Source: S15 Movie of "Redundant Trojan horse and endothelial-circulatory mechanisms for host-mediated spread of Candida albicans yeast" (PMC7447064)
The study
The authors inject the fungus Candida albicans into the yolk sac of transparent zebrafish larvae at about 32 hours post fertilization and image living fish to test what host phagocytes, blood vessel lining and blood flow contribute to the spread of yeast.

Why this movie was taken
It belongs to the experiments on blood flow. This larva is a vehicle (DMSO) control with intact blood flow. It is Tg(fli1:EGFP), whose endothelial cells carry EGFP, shown here in red. The fungus is the yeast-locked strain NRG1OEX-iRFP, shown in green. Yellow or orange is where red and green overlap; the cyan is not explained. The grey background appears to be transmitted light. It is a single-panel confocal time-lapse begun about 32 h post infection. The printed clock runs from 43 s to 7 h 2 min over 326 frames, about 78 s apart. This appears to be the full field, from which another movie was cropped. The length of the scale bar is not stated for this movie.

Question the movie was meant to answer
Where are the yeast relative to the blood vessel lining near the yolk, and does this change over time while blood is flowing?

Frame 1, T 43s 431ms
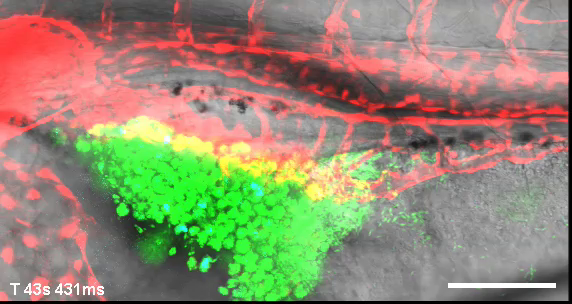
This is a zebrafish larva about two and a half days old, whose yolk is drained by a venous network, probably the subintestinal plexus. Fli1:EGFP marks its endothelium, along with the trunk vessels and intersegmental vessels above. Normally, blood moves through these vessels over the yolk surface, picking up nutrients and returning to the heart. That thin endothelial wall, along with the yolk's own covering layer, separates the yolk from the circulation.

The injected Candida overexpresses NRG1, a repressor of filamentation, so it grows as yeast and cannot rely on hyphae to pierce tissue. The experiment asks whether yeast nevertheless reach the vessels, and whether flow shapes where they go. DMSO leaves flow intact, though unlabelled blood cannot be followed in this frame.

Infection is already heavy. The yeast have built a dense mass of rounded clumps, consistent with more than a day of budding in or on the yolk. Its dorsal edge overlaps EGFP signal, and toward the tail, smaller patches and streaks of fungus lie among the plexus branches. The yeast are therefore at or very near the endothelium, but overlap alone cannot tell whether they are beneath it, inside its cells or in the lumen. Sparse fungal signal farther along the yolk may be early spread.

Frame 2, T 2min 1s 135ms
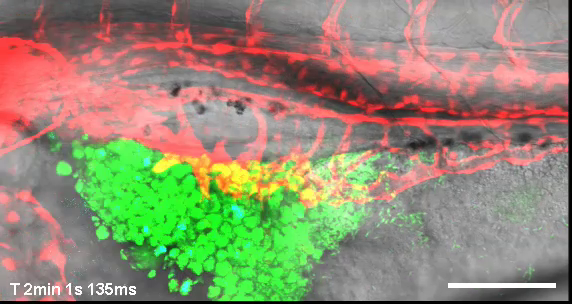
The yolk surface and its fungal load have shifted as one body, toward the heart and ventrally, while the trunk vessels, intersegmental vessels and tail-side plexus stay in place. The clumps keep their arrangement as they move, and 78 s is too short for a round of budding, so this is tissue displacement rather than fungal growth or spread. Yolk or gut contraction, or the larva settling in its mount, could cause it.

The shift tests the earlier overlap. Toward the head, most of the overlap with EGFP along the dorsal edge disappears as the yeast slide out from under that signal, so much of it was probably superposition at different depths. Farther back, an EGFP-positive strand reaching down over the mass moves with the clumps and still overlaps them. This part of the plexus probably lies on the infected yolk surface, but that does not place yeast inside the vessel.

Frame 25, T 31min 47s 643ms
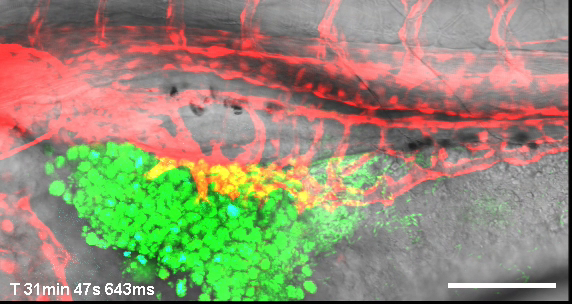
The infected yolk keeps moving, but slowly and no longer as one rigid body. Clumps at the heart-side front creep steadily: those along the dorsal edge move headward and bend ventrally, the large outlying clump sinks ventrally, and the ventral margin also edges headward. The fungus beside the plexus strand hardly moves, as if it were held more firmly there. The trunk itself settles slightly ventrally and headward, so part of this creep belongs to the whole larva; slow flow or contraction of the yolk could add the rest. Non-motile yeast cannot crawl, though host phagocytes carrying them cannot be excluded because none are labelled.

The clumps stay intact and show no clear enlargement, so the change at the front is mostly redistribution rather than growth; half an hour probably allows at most part of a division cycle.

The zone of overlap with Fli1:EGFP persists along the same strand and plexus branches, supporting a stable association with the infected yolk surface. Farther tailward the fungal cover between the branches thins by about a fifth, opening small clear patches, whereas the separate oval yeast ventral to the plexus stay. A slight depth change or removal of yeast could do this. I see no yeast clearly entering a vessel or being swept along one.

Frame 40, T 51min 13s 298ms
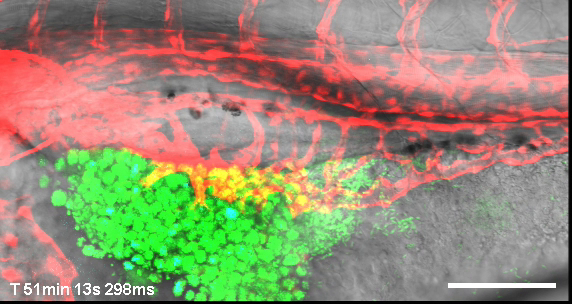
Host tissue and fungus settle ventrally together at the heart end, so much of this slow drift belongs to the animal rather than to the yeast. The large outlying clump sinks by about as much as the Fli1:EGFP-positive strand in front of it, and the heart-side endothelium above also moves ventrally, while the intersegmental vessels shift little. This weakens my earlier reading of the sinking as internal yolk flow; slow bending or settling of the anterior body probably contributes.

A smaller local movement remains. One small clump at the leading edge moves farther headward and ventrally than its neighbours, widening the gap behind it. Loosely held yeast carried by yolk or fluid could do this, as could unlabelled phagocytes.

The main mass does not clearly enlarge. Its overlap with the plexus strand persists as both shift slightly, consistent with close apposition, but the fungus could still lie beneath or inside the vessel. No yeast visibly enters the circulation.

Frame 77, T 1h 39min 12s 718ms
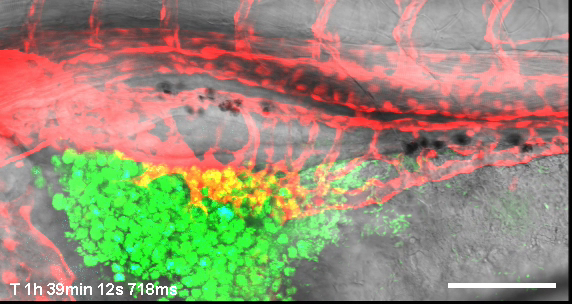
An Fli1:EGFP-positive cell leaves the tail-side ventral vessel, patrols the yolk surface and turns back. A process pushes out from the vessel wall at about 1 h, and by 1 h 10 min the cell is free. It crawls ventrally, lies against an isolated fungal speck at about 1 h 20 min, then returns toward the vessel while the speck stays in place. This out-and-back path at leukocyte-like speed favours a myeloid cell carrying the reporter over a detached endothelial cell, and it shows contact without visible removal of yeast.

Elsewhere the infected yolk surface and its plexus move together. Trunk vessels drift slightly headward, but the tail-side margin of the fungal mass and the ventral plexus branches over it travel farther. The large clump at the front barely advances, so the mass shortens from behind; yolk contraction, resorption or slow rotation could cause this, whereas budding would not draw the rear margin inward.

Near the heart, a thin rim of overlap with Fli1:EGFP returns along the dorsal clumps as they settle against that endothelium, so it supports superposition or contact rather than entry. Over the plexus, overlap persists as vessel and yeast move together. Fungal cover between the tail-side branches keeps thinning, and I see no yeast entering the circulation.

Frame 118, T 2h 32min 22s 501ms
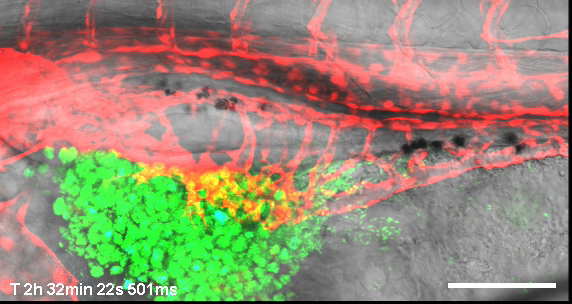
The plexus and the fungus beside it are slowly rearranging. One branch descending from the dorsal vessel can now be followed farther ventrally, across a patch that earlier held mostly fungal signal, to the ventral vessels. Subintestinal vessels normally remodel at this age (PMC4401649), so endothelial growth or movement could contribute, but thinning of the fungal cover or a small depth change could also reveal an existing branch. Fungal haze behind the mass and between the tail-side branches continues to thin, whereas the oval yeast just ventral to the plexus remain separate cells, some now arranged in a loose ring.

The broad ventral vessel is informative: much of its apparent lumen contains little fungus, while overlap with Fli1:EGFP lies mainly in spots along its walls. That favours yeast against or just outside the endothelium, though yeast inside endothelial cells or unlabelled phagocytes remain possible.

The Fli1:EGFP-positive cell that had patrolled the yolk comes back beside the tail-side vessel at about 1 h 48 min and is no longer separate by 2 h, so it may have rejoined the wall or left the imaged depth. At the heart end, a few small dorsal clumps move farther headward while the lower front of the mass sinks. Local transport must therefore add to whole-body drift. No yeast is visibly carried off by blood.

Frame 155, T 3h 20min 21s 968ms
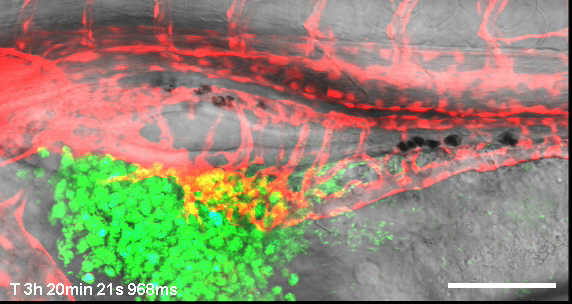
The plexus keeps its main branches while the fungus around them keeps thinning and the whole trunk drifts slightly headward. Over the dorsal mass, Fli1:EGFP forms a mesh with fungal clumps sitting in its gaps. Farther tailward, yeast still lie between branches and touch the vessel walls, but their cover is reduced by about a quarter, and haze behind the mass falls by about a third. The broad ventral vessel still shows little fungus in its lumen, which strengthens the case for yeast mainly outside the vessels. Removal by unlabelled phagocytes and a depth shift could both thin the cover. The oval yeast just ventral to that vessel keep their number and their loose ring, so loss of signal does not affect the whole field equally.

Over the gut, a round Fli1:EGFP-positive body bulges from the wall of an anterior descending vessel soon after 2 h 40 min, slides down against the vessel below and flattens into it by the end. It could be an endothelial cell rounding during remodelling or a myeloid cell on the wall, and it carries no visible yeast.

At the heart end, the lower front creeps headward and ventrally, reversing its earlier slight settling. No yeast visibly enters the blood, though brief transit could be missed at 78 s sampling.

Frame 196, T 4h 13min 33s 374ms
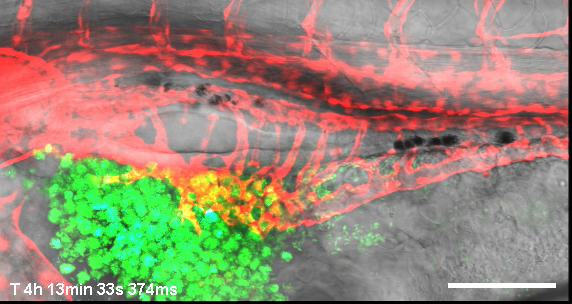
The tail-side plexus is losing its fungus. Between 3 h 20 min and 4 h 14 min, cover between those branches falls by about two thirds, leaving small beads along the vessel walls, and the haze behind the mass halves. The oval yeast just ventral to the vessel keep their number while their ring breaks up, so bleaching is unlikely. Clearance by unlabelled phagocytes, displacement or a local depth change remain possible. Over the dorsal mass, clumps stay in the same gaps of the Fli1:EGFP mesh, and the broad ventral vessel still shows little fungus in its lumen.

Soon after 4 h 8 min, a compact fungal body separates from the clumps in the mesh and begins to move dorsally across the branches. Yeast cannot crawl, and blood would sweep it away within one frame, so a phagocyte probably carries it.

The tail-side ventral vessel also changes: an Fli1:EGFP-positive swelling appears on its yolk-facing wall from about 3 h 40 min and rounds up while still attached. Over the gut, another small Fli1:EGFP-positive body passes headward across the last descending vessels; neither carries visible yeast.

Inside the mass, an additional signal that the background does not identify becomes more extensive on the clumps, so its meaning cannot be assigned.

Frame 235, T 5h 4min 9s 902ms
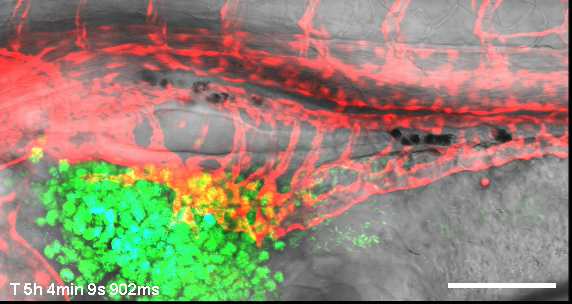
A fungal body is being carried away from the plexus. It climbs dorsally across the branches, turns headward at about 4 h 35 min, crosses the descending vessels and reaches the partial Fli1:EGFP strand over the gut by 5 h 4 min. Its overlap with Fli1:EGFP appears over vessels and disappears between them, so the reporter does not label its carrier. At roughly one and a half intersegmental intervals per hour it is much too slow for flowing blood but suits an unlabelled crawling phagocyte. This is the clearest outward transport of yeast so far.

The swelling on the tail-side ventral vessel becomes a round Fli1:EGFP-positive body on its outer wall and detaches at about 4 h 34 min, then stays just ventral to it. It arises at the vessel, but it could be a shed endothelial cell or a myeloid cell leaving, and it carries no visible yeast.

Fungus between the tail-side branches thins further, and the gap they enclose shrinks by about a fifth, suggesting that the plexus is remodelling. Over the mass, clumps remain in the mesh gaps while overlap along parts of its walls decreases. At the heart end, a small group of clumps moves headward along the anterior endothelium. The unidentified signal inside the mass also spreads.

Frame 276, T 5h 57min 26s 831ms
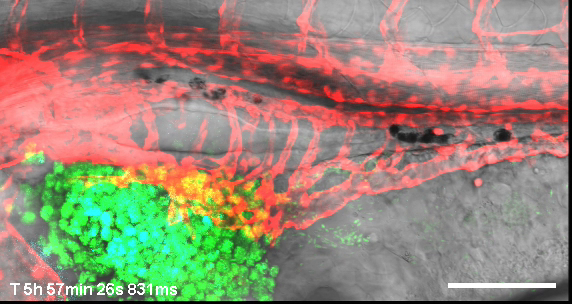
At the heart end, one small yeast reaches the wall of a large Fli1:EGFP-lined vessel, probably the common cardinal vein, and comes to lie on its vascular side. Two fungal specks touch the outer face at about 5 h 30 min. One stays outside; the other overlaps the wall from about 5 h 35 min, and by about 5 h 53 min it sits a few micrometres or so inside the wall line. It stays there instead of being swept away. That would fit uptake by endothelium or a cell on the wall better than free entry into fast blood, though passage above or beneath the vessel remains possible in this view. Larger clumps press against the same wall, and one loses its rounded outline and becomes a streaky patch, through movement, focus or breaking apart.

The fungal body crossing the gut moves on headward and is lost by about 5 h 10 min. Faint fungal-channel patches appear there later and shift position, consistent with further unlabelled carriers or autofluorescent cells. The partial Fli1:EGFP strand lengthens toward the ventral vessels, suggesting endothelial extension, though a depth shift is possible.

The tail-side gaps are now almost empty of fungus, and the enclosed gap shrinks further. The rounded Fli1:EGFP-positive body stays beneath the ventral vessel.

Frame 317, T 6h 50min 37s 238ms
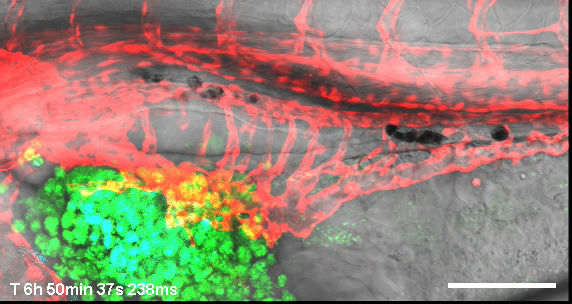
Fungal signal is now moving over the gut, outside the main mass. Several faint patches drift separately, one climbing dorsally and tailward between about 6 h 5 min and 6 h 20 min, and others gather beside the partial Fli1:EGFP strand, where the patch enlarges and persists. Independent paths fit yeast in unlabelled phagocytes, but autofluorescent host cells remain possible. At least one Fli1:EGFP-positive body also moves there.

At the heart-side vessel, the yeast on the vascular side of the wall stays put until about 6 h 35 min, then can no longer be found. It may have left with the blood, been digested or moved out of depth; its departure is not seen. The streaky patch beside that wall resolves again into rounded clumps, so blur from movement or focus explains it better than breaking apart.

The tail-side plexus is consolidating: the gap between its branches loses nearly half its remaining area as the bordering vessels thicken toward each other. In other larvae of this age, subintestinal loops close by regression or fusion of cross branches (PMC4401649). Almost no fungus remains there, while clumps still fill gaps in the mesh over the mass.

At the ventral rear margin, clumps spread tailward although the trunk drifts headward, so yolk movement or local expansion must contribute.

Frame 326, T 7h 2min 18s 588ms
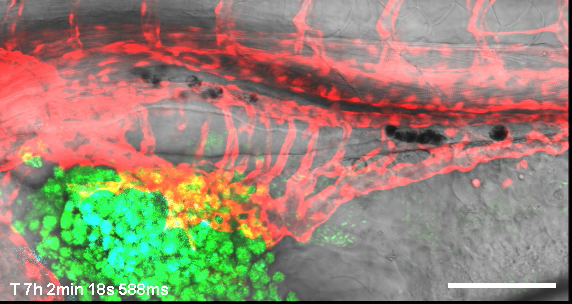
Two Fli1:EGFP-positive cells leave the tail-side ventral vessel and crawl over the yolk. One is already free just beneath the wall by about 6 h 53 min and stretches as it moves ventrally. The second is drawn out as a stalk still joined to the wall, and is free a frame later. Both change shape from frame to frame and converge on a small refractile, unlabelled body, wrap around it for a few minutes, then separate, one moving back toward the vessel. They cover close to a quarter of an intersegmental interval in under three minutes. Such rapid, shape-changing migration and brief probing fits leukocytes carrying the reporter much better than shed endothelium, and their exit looks like extravasation, although the crossing of the wall itself is not resolved in depth. Neither carries visible yeast. The older body nearby stays round and still, so it may be a different kind of cell or a dying one.

The infected mass barely changes. Fungus still fills the gaps of the plexus mesh, and overlap increases along the strand crossing its ventral part, which a slight depth shift or closer contact would explain. The patch over the gut persists, and the oval yeast remain beneath the vessel. No new yeast is seen at the wall of a vessel lumen.

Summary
Endothelium labelled by Fli1:EGFP forms a venous plexus over the gut and yolk, where blood normally collects nutrients. Yeast-locked Candida, which cannot use hyphae to invade, already filled much of the yolk beside it at 43 s. Trunk, plexus and fungus drifted headward together, while clumps stayed in the gaps of the vessel mesh over the mass to 7 h 2 min.

The tail-side plexus behaved differently. Fungal cover between its branches thinned throughout, fastest between 3 h 20 min and 4 h 14 min, and was almost gone by 5 h 57 min; the gap between branches then shrank to about a quarter of its early area. From 4 h 8 min to about 5 h 7 min a fungal body moved from the mesh to the gut at crawling speed, probably inside an unlabelled phagocyte. At the heart end, one yeast met a large vessel wall at about 5 h 30 min and lay on its vascular side from 5 h 53 min to about 6 h 35 min. The main mass showed no clear growth.

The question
Most yeast lie beside, and apparently outside, the vessel lining near the yolk, and contact over the mass persists. The relation does change: tail-side contact is largely lost, one fungal body is carried away from the plexus, and one yeast passes the wall line of the heart-side vessel. Its long stay there suggests retention in or on the endothelium rather than free blood.

The movie therefore answers partly. It shows lasting proximity with a few departures, but this view cannot separate crossing, uptake by endothelium and superposition in depth. Blood flow itself is unseen, fast entry could be missed at 78 s sampling, and one control larva cannot show flow's effect.

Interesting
1. Fli1:EGFP-positive cells leave the tail-side ventral vessel: one at about 1 h patrols the yolk, touches a fungal speck and returns; two more crawl out at about 6 h 53 min. A third kind rounds up on the wall and detaches at 4 h 34 min, then stays still. The crawling cells are probably leukocytes; the round one is uncertain. Macrophage, neutrophil and endothelial nuclear reporters with faster volumetric imaging would distinguish these.

2. Fungus leaves the tail-side plexus while one fungal body travels to the gut and faint patches gather there. Phagocyte transport links these, but the carriers are unlabelled and the thinning could include a depth shift. Thinning and travel are clear; the cause is likely but unproved. Full-depth counts in larvae with labelled phagocytes, with and without phagocyte depletion, would test it.

3. One yeast appears on the vascular side of the heart-side vessel wall. Its change of side in this view is fairly clear; true crossing is uncertain. A labelled lumen and optical sections through the wall would show whether it is in endothelium, in blood or at another depth.

4. The tail-side loop closes as its yeast disappear, and a strand over the gut lengthens. Normal subintestinal pruning could explain both (PMC4401649), as could a response to infection. Tracking endothelial nuclei in infected and mock-injected siblings would test this.

5. An additional signal, not identified in the background, spreads through the main mass mainly between 3 h 20 min and 6 h. Its meaning is unknown; knowing its source would show whether it reports the yeast or the host.

